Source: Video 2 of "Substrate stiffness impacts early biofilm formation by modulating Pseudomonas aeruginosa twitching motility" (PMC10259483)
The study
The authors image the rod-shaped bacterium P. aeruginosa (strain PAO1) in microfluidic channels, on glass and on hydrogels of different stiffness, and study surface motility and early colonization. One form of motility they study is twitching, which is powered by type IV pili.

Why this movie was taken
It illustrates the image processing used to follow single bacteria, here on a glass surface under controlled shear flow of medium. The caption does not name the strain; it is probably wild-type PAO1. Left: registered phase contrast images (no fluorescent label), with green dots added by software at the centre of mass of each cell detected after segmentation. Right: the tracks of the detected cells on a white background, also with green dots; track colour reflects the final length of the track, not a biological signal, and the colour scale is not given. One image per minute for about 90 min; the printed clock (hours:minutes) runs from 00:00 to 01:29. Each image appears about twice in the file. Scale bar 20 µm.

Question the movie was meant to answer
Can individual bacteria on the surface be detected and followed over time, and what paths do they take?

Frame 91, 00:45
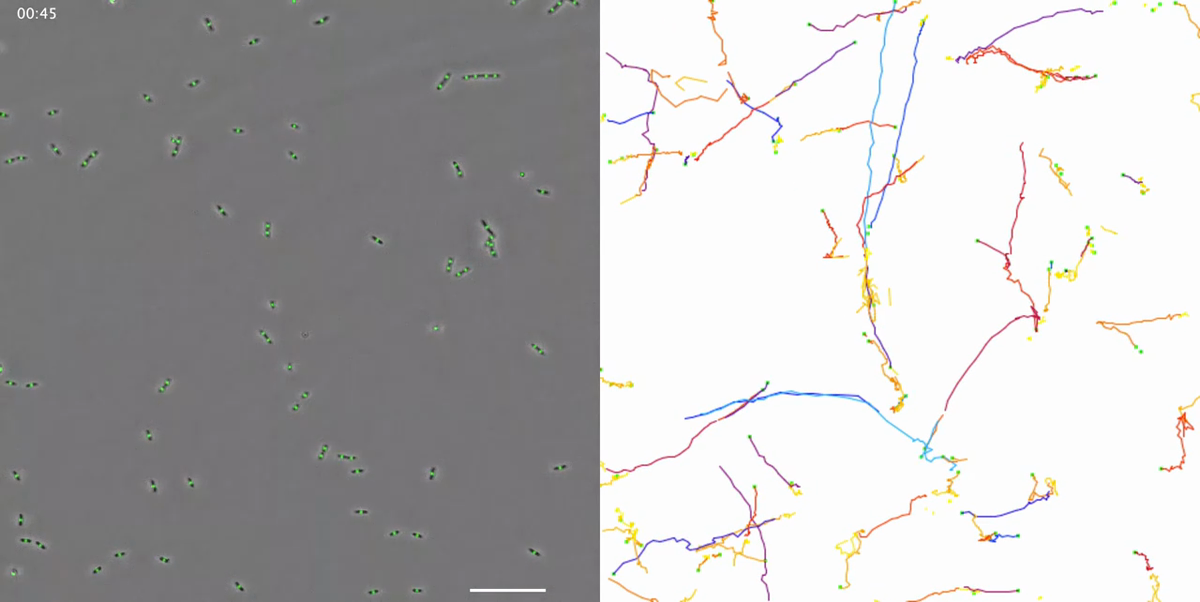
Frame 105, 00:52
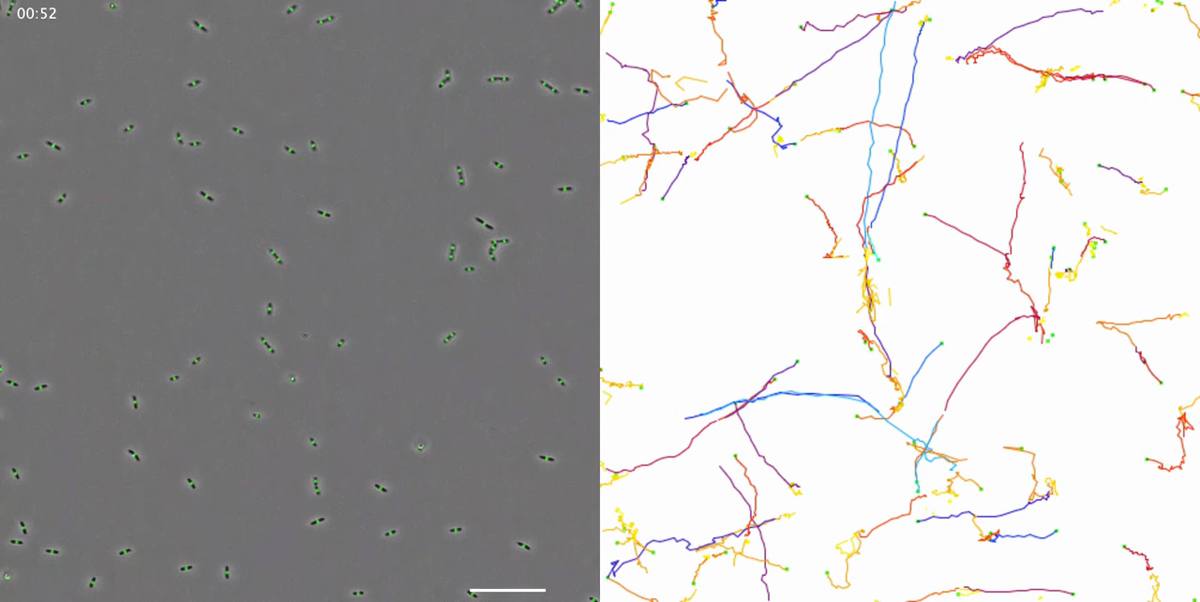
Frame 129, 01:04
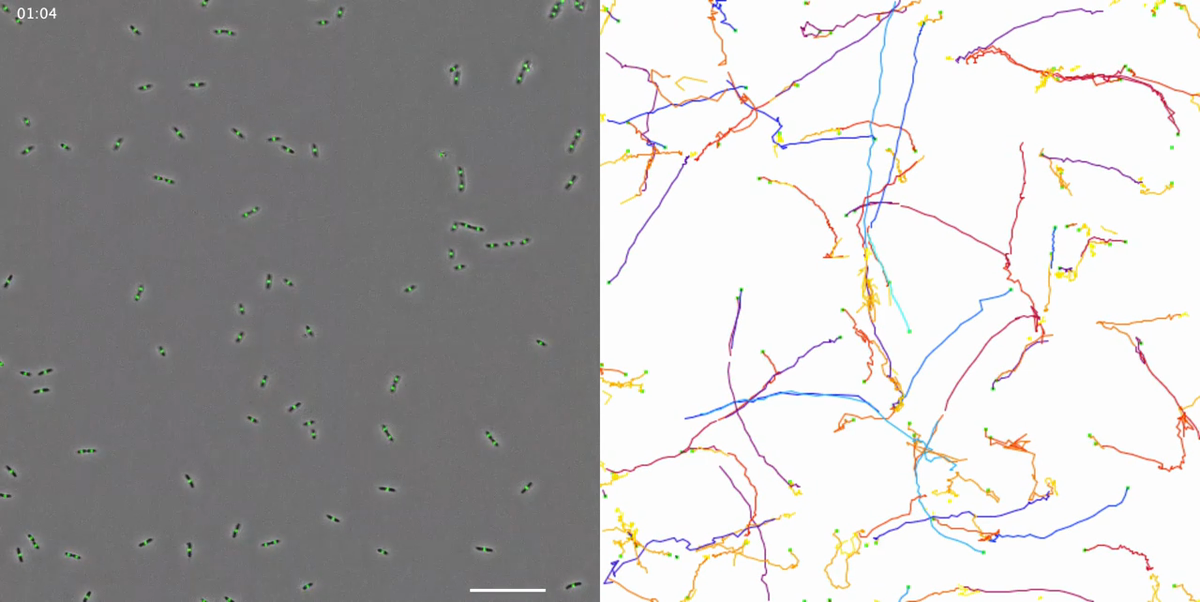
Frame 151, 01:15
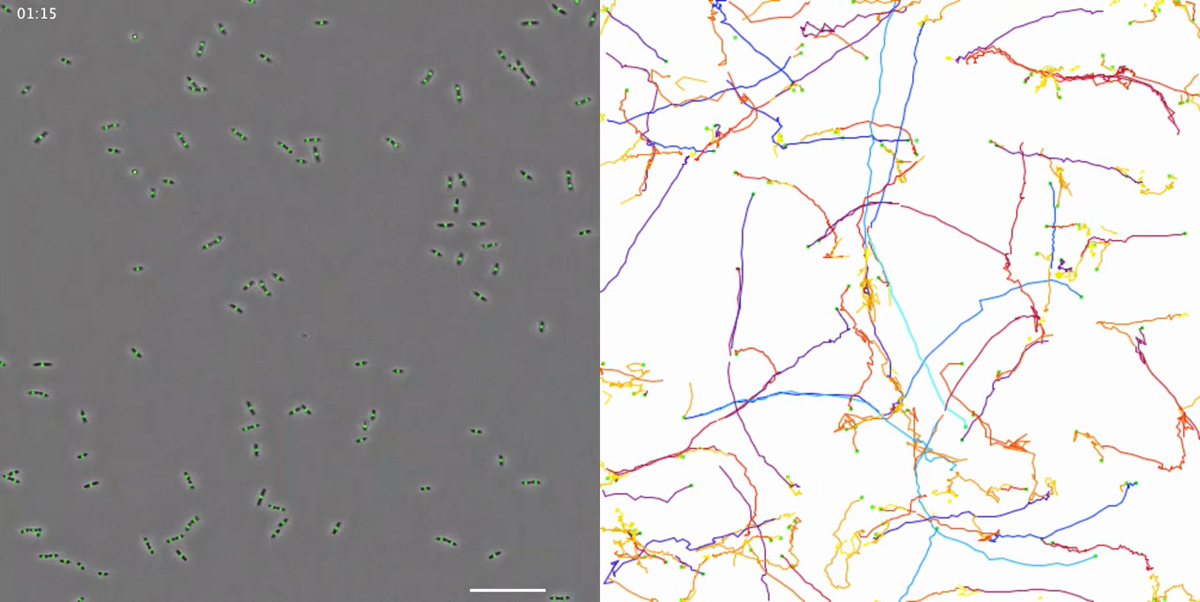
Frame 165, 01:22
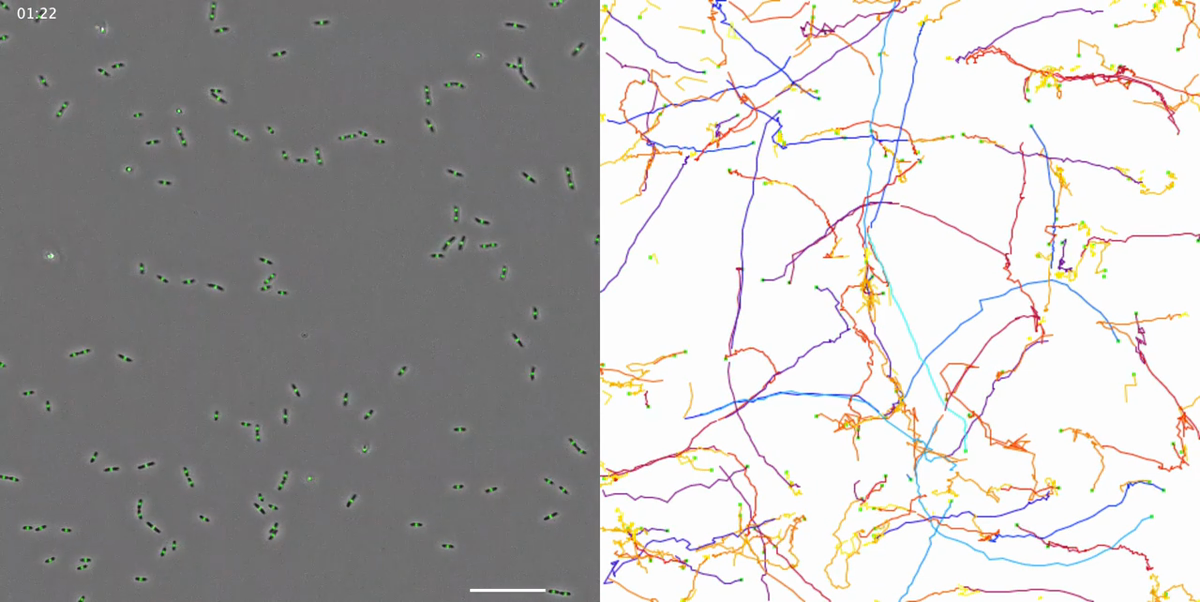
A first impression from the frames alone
When a moving cell divides, the front daughter tends to keep the motion and the rear one stops or lags. Seen: at 01:00 and 01:08 the leading daughter continued on the parent's heading at just over 2 µm/min while the trailing daughter stopped. At 00:48 both kept the heading but the leader pulled ahead. This is more specific than 'sisters differ', because position relative to travel seems to predict which one moves. Inference: the front daughter inherits the parent's active old pole. The rear daughter must activate its new pole to follow, or pull backward from its own old pole, as a trailing half appeared to do at 00:40. Unequal c-di-GMP inheritance is known in this species and could coincide with this. The sample is only a few divisions picked by eye.

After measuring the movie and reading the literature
Front daughter keeps crawling, rear daughter stalls
In one movie of Pseudomonas crawling on glass, the front daughter outran the rear one in 22 of 24 divisions of moving cells; front daughters usually carried on as if no division had happened, and no rear daughter followed at more than a slow creep in the first three minutes.

Not tested, because it cannot be in these films: the cause. Nothing marks pili, motors or c-di-GMP, there is no mutant movie, only one glass movie exists, and my exclusions were not blind.

A twitching bacterium pulls itself along with pili at its front. What happens when it divides while travelling? The first reader picked out three divisions. All are real: at 01:00 and 01:08 the leader runs on at over 2 µm/min while its sister stays; at 00:48 the sister creeps forward only slowly; at 00:40 the rear one backs away.

I then scored the whole movie: 89 candidate splits, 29 clean divisions of moving cells, 24 with both daughters followed. The leader was faster in 22 of 24. Median speeds were 1.06 µm/min for parents, 1.51 for leaders, 0.30 for rear daughters; no rear daughter went forward faster than 0.2 over the first three minutes and nine went backward. The control that matters is undivided cells moving by the same rule: 383 of 418 samples kept going forward, just like leaders (22 of 24), and 370 of 418 exceeded 0.2, against 0 of 24 rear daughters. So the front daughter acts as if nothing happened; the rear one is changed. Flow, sister size, drift and late splitting do not explain it.

Both sisters first tend to leave with the old pole in front. New-pole-led steps are rare at first in rear daughters (3 of 29) and reach about a third after 6 min. The simplest inference is that the running pole goes to the front daughter and new poles begin pulling late.

Against a strict rule: two rear daughters were faster, two leaders moved backward along the axis, two pairs parted at equal speed, five leaders were slower than their parent and five were lost. Slow parents show little bias (17 of 27). On stiff gel the rear daughter lags in 11 of 13, about four doubtful, but leaders there also slow down; soft gel has no moving parents.

The source paper pools its tracks and assumes daughters move 'in sync' before one detaches, which these 24 pairs do not. Nearest papers place the motor at the leading pole and the pilus machinery at the septum, proposing immediate use of new poles. I found no front/rear count in print, but two likely papers could not be read. The result is close to what known polarity predicts. Next: a labelled pilus motor followed through division.

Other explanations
1. Unequal c-di-GMP or flagellum inheritance makes a mover and a stayer. Known in this species (PMC3861689); would need the flagellated pole to lead. Not testable here; 15% as main cause, possible contributor.
2. Flow: headings isotropic, 2.5 mPa; 2%.
3. Release or growth push at separation: may explain part of the small outward drift (both sisters move outward even from slow parents), not sustained leader motion over 6-12 min; 5%.
4. Detection bias (gap needed to see a split): split length is equal in moving and slow parents and few blobs are long, but pairs in tandem for a short time cannot be wholly excluded; 3%.
5. Rear cell tethered by pili or matrix: explains stalling, not the 9/24 that back away; partial contributor, 5%.
6. Ordinary random stopping: undivided movers fall below 0.3 µm/min in only 29/418 samples, against 12/24 trailing daughters; under 1%.

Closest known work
Nearest opened: PMC5285504 (passages): pilus machinery at the septum, proposing daughters 'poised to extrude pili from new poles as soon as they separate'; localization, not sister motility. PMC10519157 (passages): PilB at the pole facing motion, reversals; no sister comparison in passages read. PMC11371657: mid-cell PilT-YFP can be split unequally; 13 repolarizations in new daughters; no front/rear comparison. PMC3861689: c-di-GMP differs between flagellated and non-flagellated daughters; swimming. PMC11255338, PMC10653833 (Myxococcus): symmetric daughters, new-pole secretin visible about 20 min after cytokinesis on average. PMC5515259, PMC5595344: FimX and motility types; no daughter comparison in passages read. Not opened: PMC8325320 (not in the open collection) and Laventie 2019 (not found by search). Left as new: the front/rear rule with counts, its undivided control, and outward old-pole-first departure with delayed new-pole-led movement.

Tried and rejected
Tests that could not be run: labelled pili or motor, c-di-GMP reporter, pilus mutant movie, second glass movie, blind scoring (exclusions were by eye with outcome visible). First segmentation was broken by green dots, replaced; a slower script returned nothing. Size, flow, drift, delayed splitting and ordinary stopping were tested and do not account for the result. Counter-cases: k46 (parted at similar speeds), k66 (crowded), k45 (leader turned back along the axis), k25 and k62 (both left at equal speed).

